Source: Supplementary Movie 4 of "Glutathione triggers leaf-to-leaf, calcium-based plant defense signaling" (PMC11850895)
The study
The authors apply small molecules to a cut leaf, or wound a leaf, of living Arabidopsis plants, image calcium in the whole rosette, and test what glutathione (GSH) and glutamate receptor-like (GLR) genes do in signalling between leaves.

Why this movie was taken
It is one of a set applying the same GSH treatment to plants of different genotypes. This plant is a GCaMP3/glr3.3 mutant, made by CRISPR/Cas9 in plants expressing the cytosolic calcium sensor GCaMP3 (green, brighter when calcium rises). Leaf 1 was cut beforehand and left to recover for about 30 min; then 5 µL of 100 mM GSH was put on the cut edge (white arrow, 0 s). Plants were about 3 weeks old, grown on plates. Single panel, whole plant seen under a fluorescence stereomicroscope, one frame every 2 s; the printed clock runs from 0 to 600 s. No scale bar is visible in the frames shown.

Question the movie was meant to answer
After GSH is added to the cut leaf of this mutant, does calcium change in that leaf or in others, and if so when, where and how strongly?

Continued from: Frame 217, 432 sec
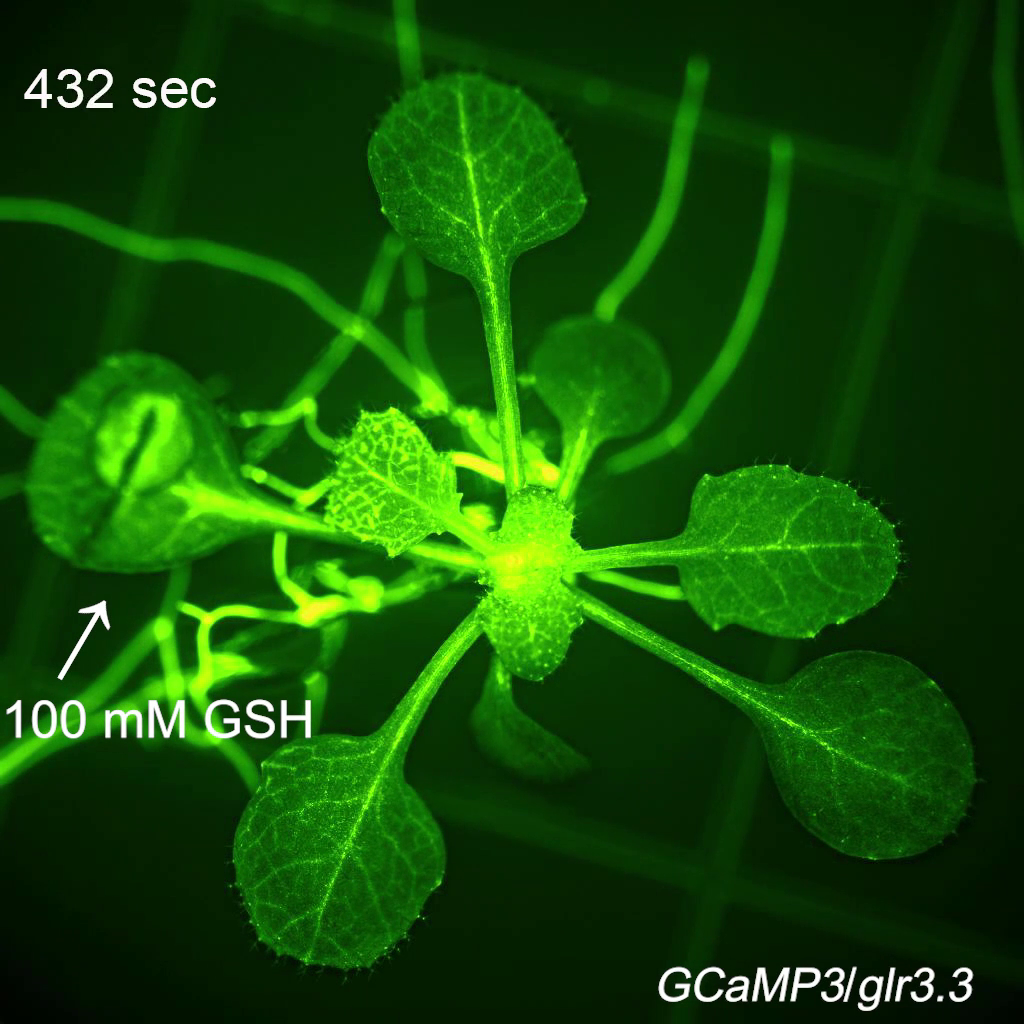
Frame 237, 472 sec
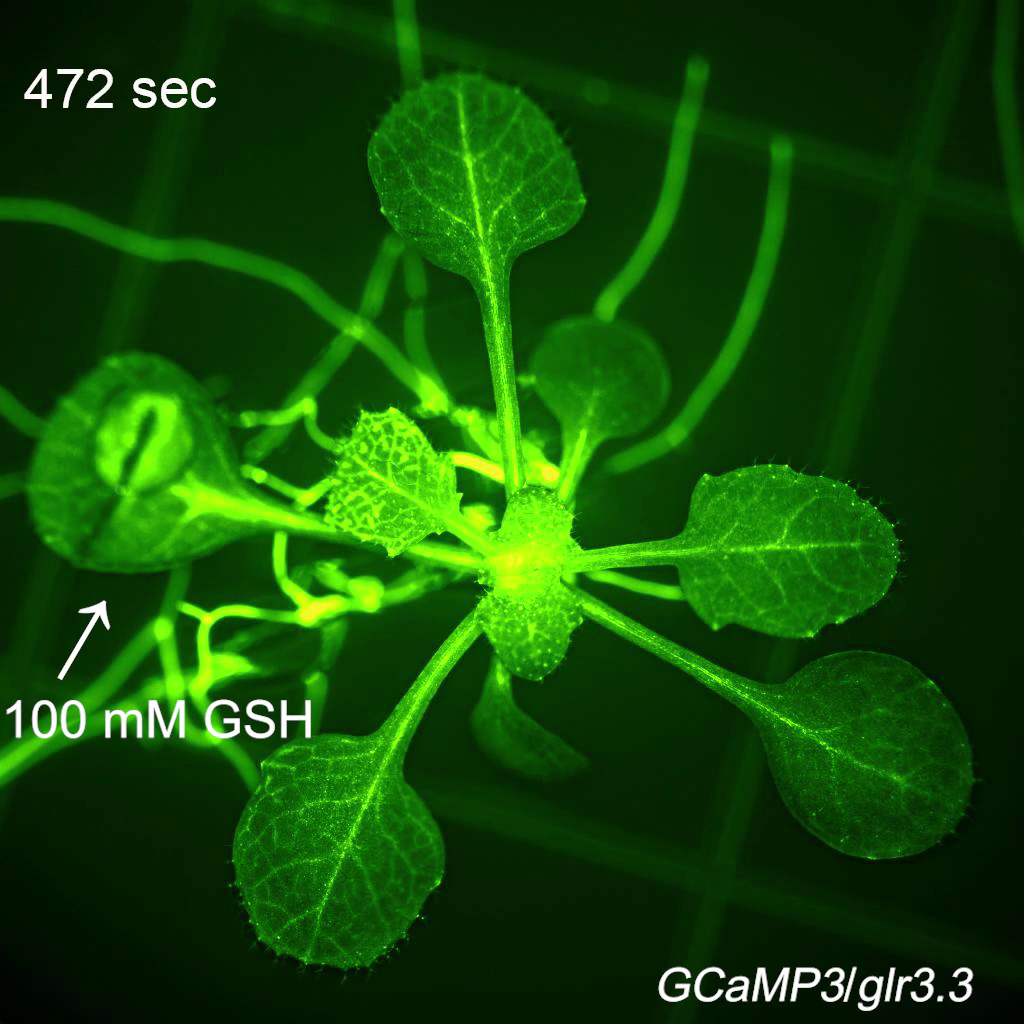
The mutant holds its late calcium response through these 40 s, about 420 s after GSH landed, with no recovery. In the small toothed leaf beside leaf 1, the fine-vein network keeps its overall brightness, and the flanking patches toward the tip and margins stand out a little more than the strands between them. If real, this slow change probably means that cells beside the veins are still gaining calcium while the veins themselves hold steady.

Leaf 1's midvein and petiole stay at about 1.8-2.1 times their early level near the blade, close to what the display can show, so any further rise there is hidden. The changes around its cut follow the droplet and probably reflect shrinking liquid.

The mature leaf beyond the small toothed leaf and the one on leaf 1's other side still gain slightly, with tissue next to the midvein base beginning to glow. There the signal is strongest at the base and midvein, whereas the young leaf is strongest at its tip and margins. Delivery through the veins, or the density of responsive channels, therefore probably differs between young and mature leaves.

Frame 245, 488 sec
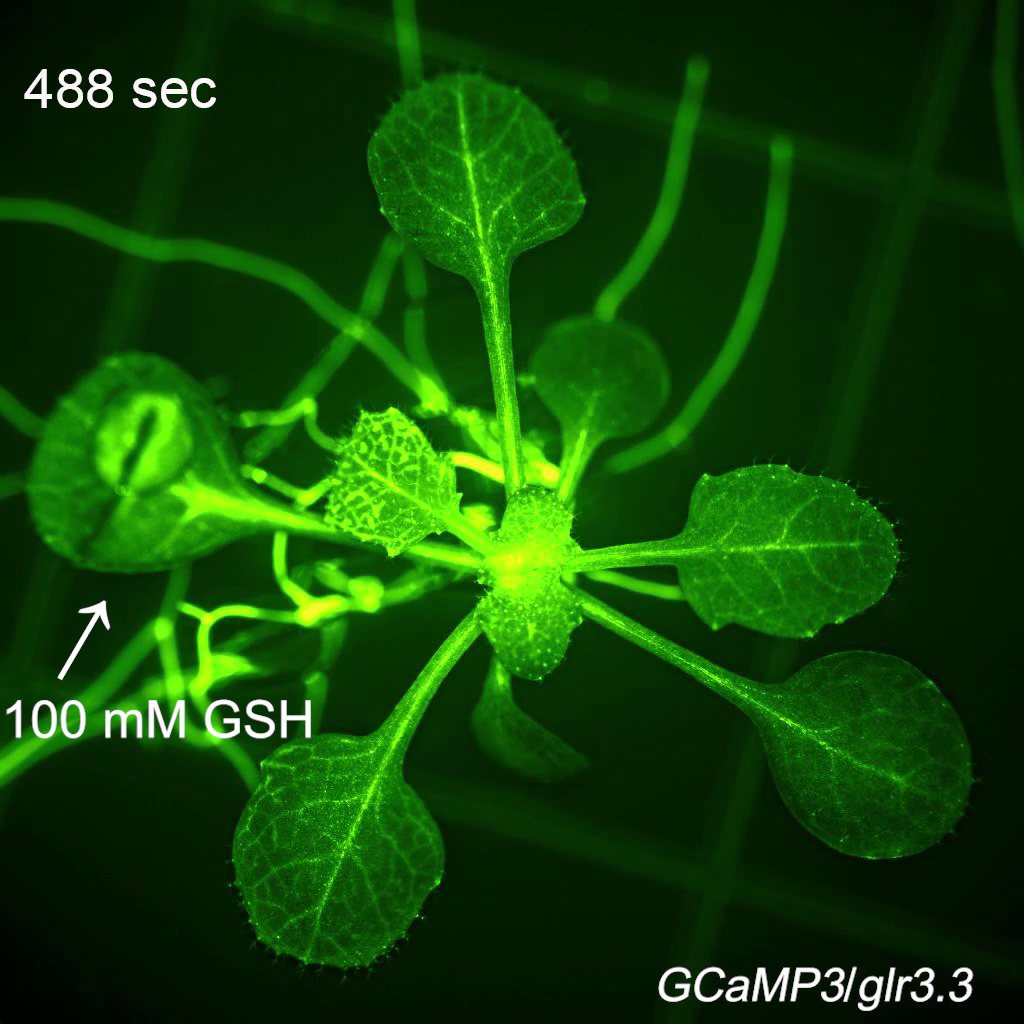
The mutant's late calcium response shows no definite change over these 16 s, about 440 s after GSH landed. The whole image flickers and ends slightly darker, background included, so the thinner look of some connecting strands in the small toothed leaf beside leaf 1 cannot be taken as falling calcium. Its fine veins and flanking patches keep their places and relative brightness, which again points to entry maintained close to the veins and roughly matched by removal.

Leaf 1's midvein and petiole hold their signal as far as the stem, and the mature leaves keep their raised midveins and side veins. In the wild-type plant of this set, calcium in leaf 1 and in the first distant leaves is already well past its peak by this time. The mutant thus rises less and recovers later, perhaps because a smaller calcium rise does less to activate pumps or to exhaust the stimulus.

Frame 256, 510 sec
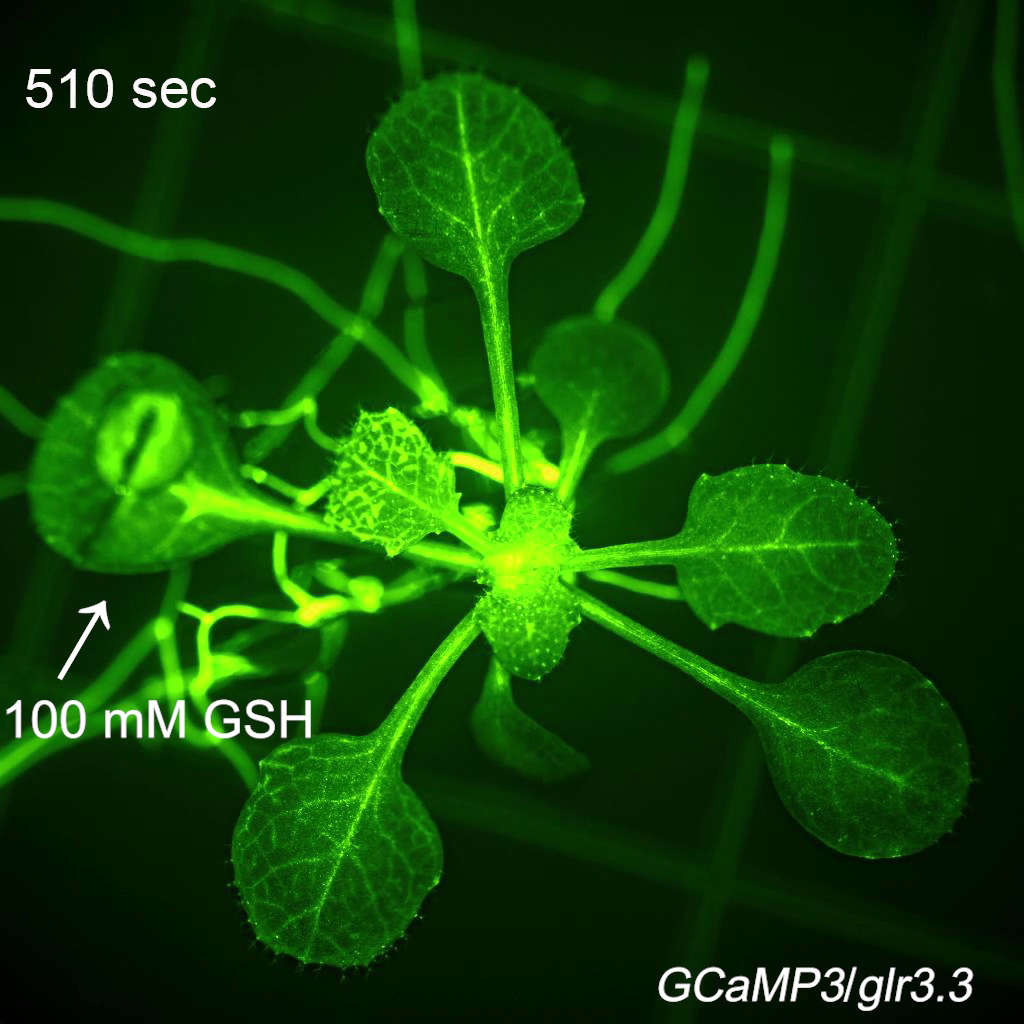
The mutant did not visibly change its calcium state over these 22 s, about 460 s after GSH landed. In the small toothed leaf beside leaf 1, the fine veins and the patches flanking them keep the same bright pattern, and any difference is no larger than the flicker between frames.

This network has been bright for more than three minutes. Calcium entry therefore probably continues close to the veins through channels other than GLR3.3, although slow calcium removal could also prolong the signal. Leaf 1's midvein and petiole stay bright to the stem. The mature leaves keep raised midveins and side veins, with signal in the tissue beside the midvein base, but their outer blades stay dim, so the persistent signal still recruits little tissue beyond the veins.

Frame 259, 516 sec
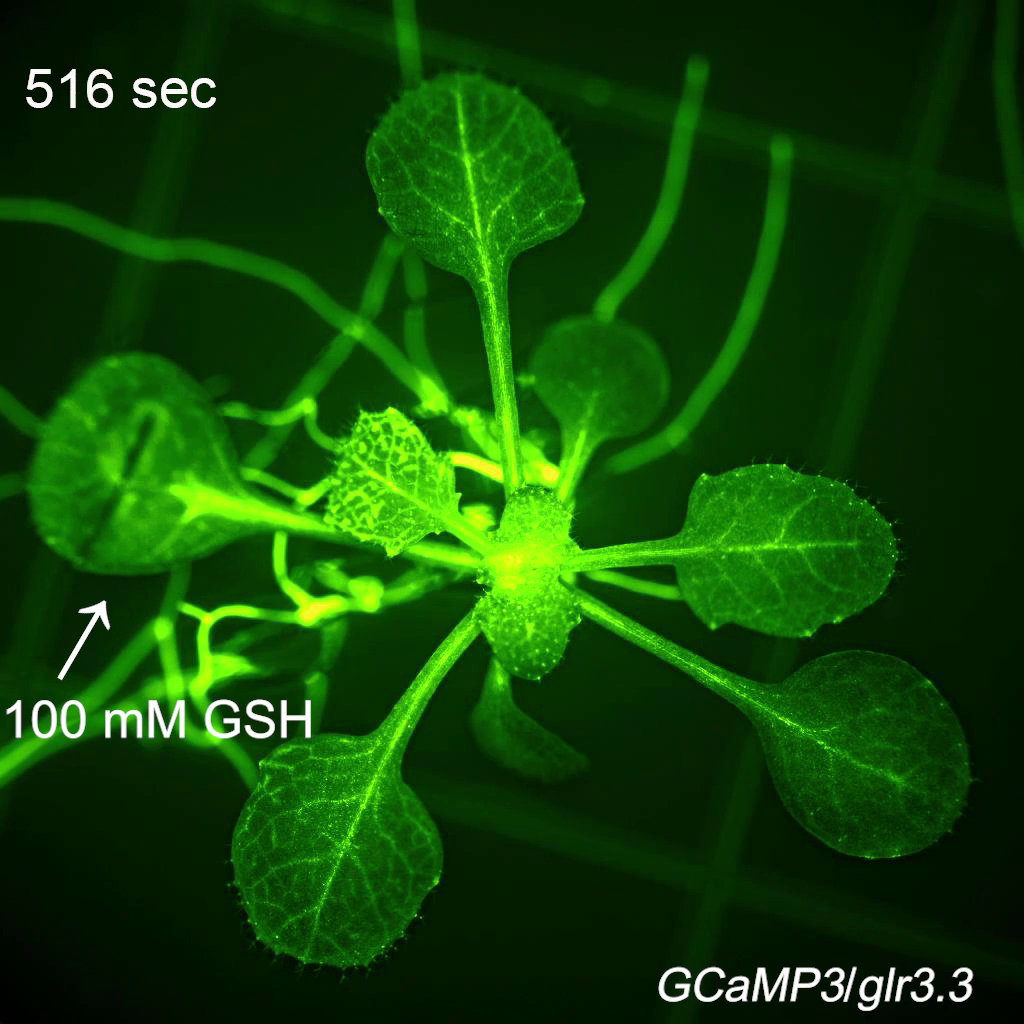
Leaf 1 loses its GSH drop over these 6 s, about 465 s after application, and the mutant shows no new calcium rise. The bright dome around the cut fades and flattens from about 514 s and is gone at 516 s. This is too fast for calcium recovery that happens to match the drop's outline, and probably too fast for evaporation. The liquid most likely spread over the blade or drained through the slit, since roots beside the leaf also change appearance. Much of the brightness under the drop was therefore its lens effect.

Not all of it was, however. The uncovered tissue still has about twice the background-corrected signal it had just before GSH, with a bright rim along the cut and lit veins leading from it, so calcium beside the cut is probably raised. This is the first view of the local response free of the drop.

Leaf 1's midvein and petiole keep their signal, so that brightness does not depend on the drop. The small toothed leaf's vein network is also unchanged, so its response does not depend moment to moment on the drop.

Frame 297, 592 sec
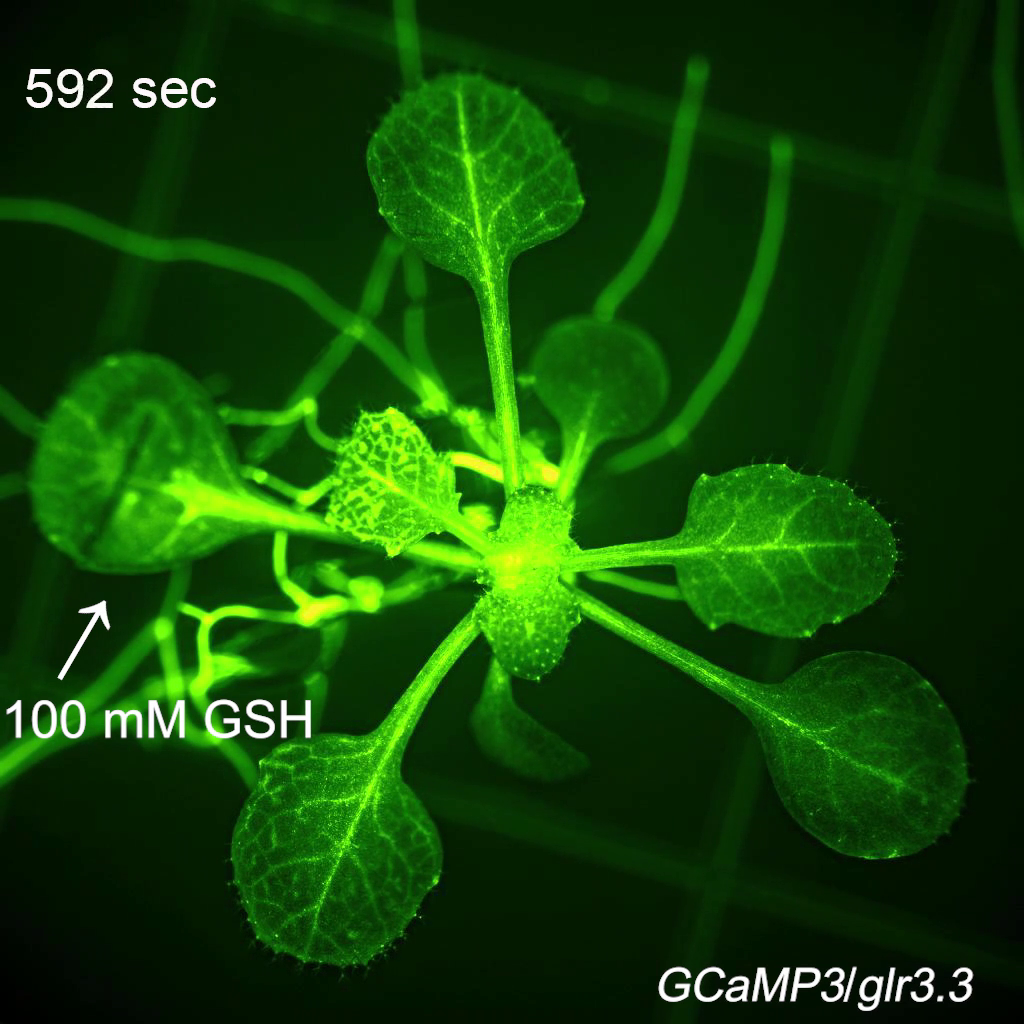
Leaf 1 continues to raise calcium in the blade between its cut and petiole, while the distant response persists without recovery, about 540 s after GSH landed. This tissue has brightened since about 130 s and now gains about another tenth, diffusely, so that the midvein edge becomes less distinct. The former drop area and the rim along the cut meanwhile fade slightly. GSH spreading through the apoplast could open remaining channels in these blade cells, but liquid entering the tissue could look similar.

In the small toothed leaf, flanking patches toward the tip and margins become broader and brighter relative to the thin strands, so more cells beside the veins are probably holding raised calcium. In the mature leaves, calcium spreads outward from the midvein: the blade base and the cells along the first side veins brighten, most clearly in the toothed leaf opposite leaf 1, the leaf on its other side and the one beyond the small toothed leaf, while their outer blades stay dim and distant roots do not rise. The late signal without GLR3.3 is therefore slow and tied to veins, and no fast front links the leaves.

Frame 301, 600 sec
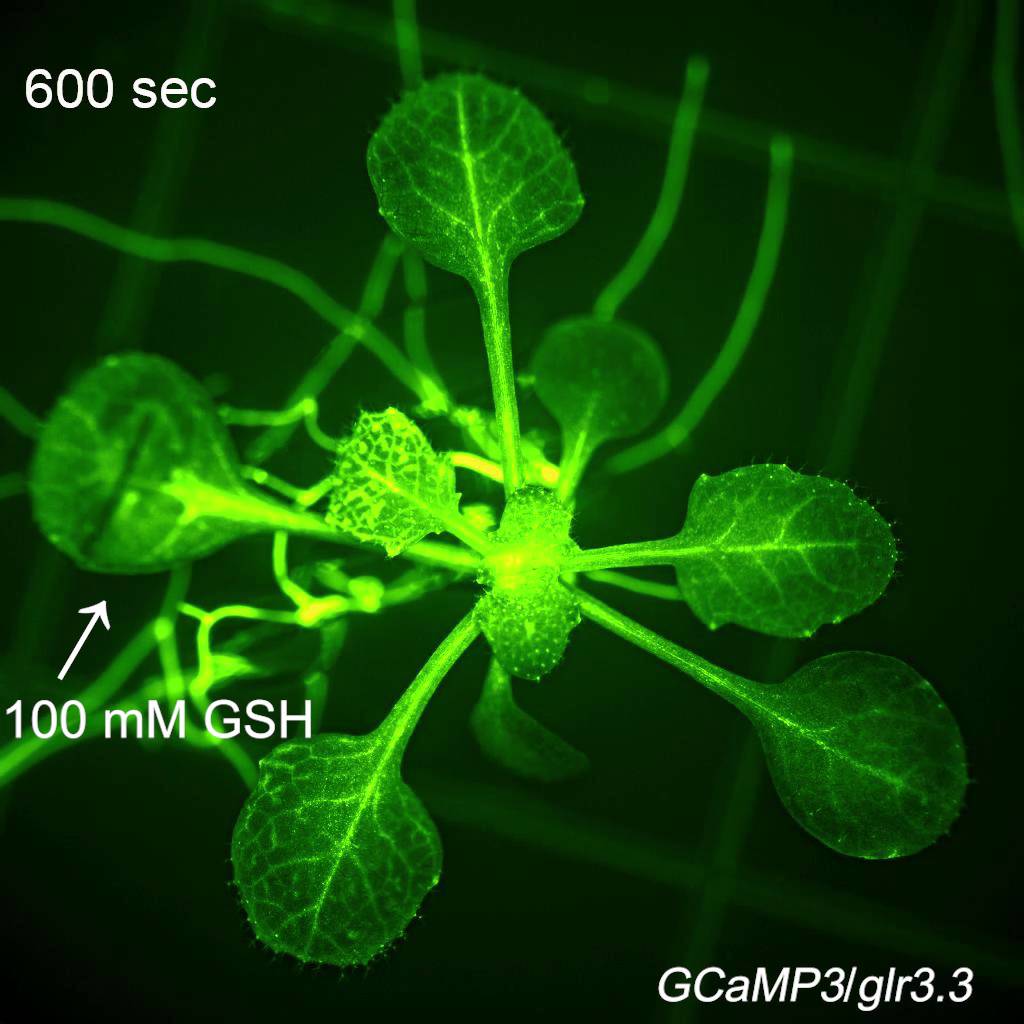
The mutant did not visibly change over these last 8 s, so the movie ends about 550 s after GSH landed with calcium still raised. In the small toothed leaf beside leaf 1, the fine veins and flanking patches keep the same bright pattern, about five minutes after the network first became clear, so calcium entry there probably still matches removal. Leaf 1's midvein, petiole and proximal blade stay bright, and so do the midveins and blade bases of the mature leaves.

Overall, the mutant first showed brief margin patches that began before the drop and so were not started by GSH. After GSH, a rise began beside leaf 1's cut within about a minute, spread slowly and weakly along its petiole over the next minute or so, and was followed by a lasting rise in the veins of every expanded leaf compared, strong only in one young leaf. In the wild-type plant of this set, GSH gave a several-fold wave across leaf 1 and then across the distant leaves. Channels other than GLR3.3 can therefore probably carry some of the response, while GLR3.3 seems to be needed for its strength and spread into the blade. Repeated plants and a mock drop would be needed to settle this.

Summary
Leaves of the rosette share vascular strands, so GSH entering a cut vein could alter calcium elsewhere; GLR3.3 is thought to help relay such signals. The clock starts before treatment: the drop lands on leaf 1 at 48-50 s. Brief GCaMP3 patches at the margins of three uncut leaves begin at about 34-42 s, before the drop, peak at 88-96 s and fade by about 130 s; a fourth leaf follows later. GSH did not start them.

From about 110 s, leaf 1's midvein brightens beside the cut. The rise extends slowly along the petiole, weaker with distance, and is visible near the stem by about 170-220 s. Veins of the other leaves gain on their blades from about 130-170 s. The small toothed leaf beside leaf 1 then forms a fine network, from about 260 s at its tip and margins, which broadens until about 354 s and persists to 600 s. In the mature leaves the rise stays weaker and spreads late from midvein and base. When the drop disappears at 516 s, the tissue beneath it is still about twice its earlier signal. Calcium probably enters through channels other than GLR3.3, at a rate that pumps do not outpace.

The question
Calcium does change in leaf 1 and in distant leaves of the mutant, but slowly and weakly. Leaf 1's midvein and petiole reach about 1.4-2.2 times their early level, starting about a minute after GSH. Distant veins follow within about another minute. The strongest distant response is in one young leaf; whole mature blades gain little. No sharp travelling front is visible.

In the wild-type movie of the set, leaf 1 lights up within 10-30 s of GSH, and distant leaves rise about two- to ten-fold, margins first, from about 115 s. In the glr3.6 movie distant leaves also respond strongly. Against these, losing GLR3.3 seems to reduce strength and spread far more than it delays the first distant change. Each genotype is one plant with its own display range, so this is not a measured effect size, and without a mock drop GSH cannot be separated from the liquid itself. Display limits and small brightness steps shared by the whole image also blur amounts.

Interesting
1. The toothed leaf responds far more than its neighbours. Its vascular connection to leaf 1, or its age, may favour delivery or sensitivity; its closeness to leaf 1 could also matter. The difference is clear, the cause uncertain. Cutting different leaves and tracing a xylem dye against the calcium map would test this.

2. The early margin patches start about 10 s before the drop and appear almost together in several leaves. The timing is fairly certain, the trigger unknown: excitation light, air movement, handling or a water-status change are possible. Recording several minutes of baseline, with and without the pipette approaching, would separate these from a GSH response.

3. Some mature blades draw inward, most clearly the two rounded ones, between 0 and 600 s. The leaves may be bending or losing water, and water stress could itself raise calcium. I am fairly sure of the movement, but not of its cause. Side-view imaging, humidity control and untreated plants would help.

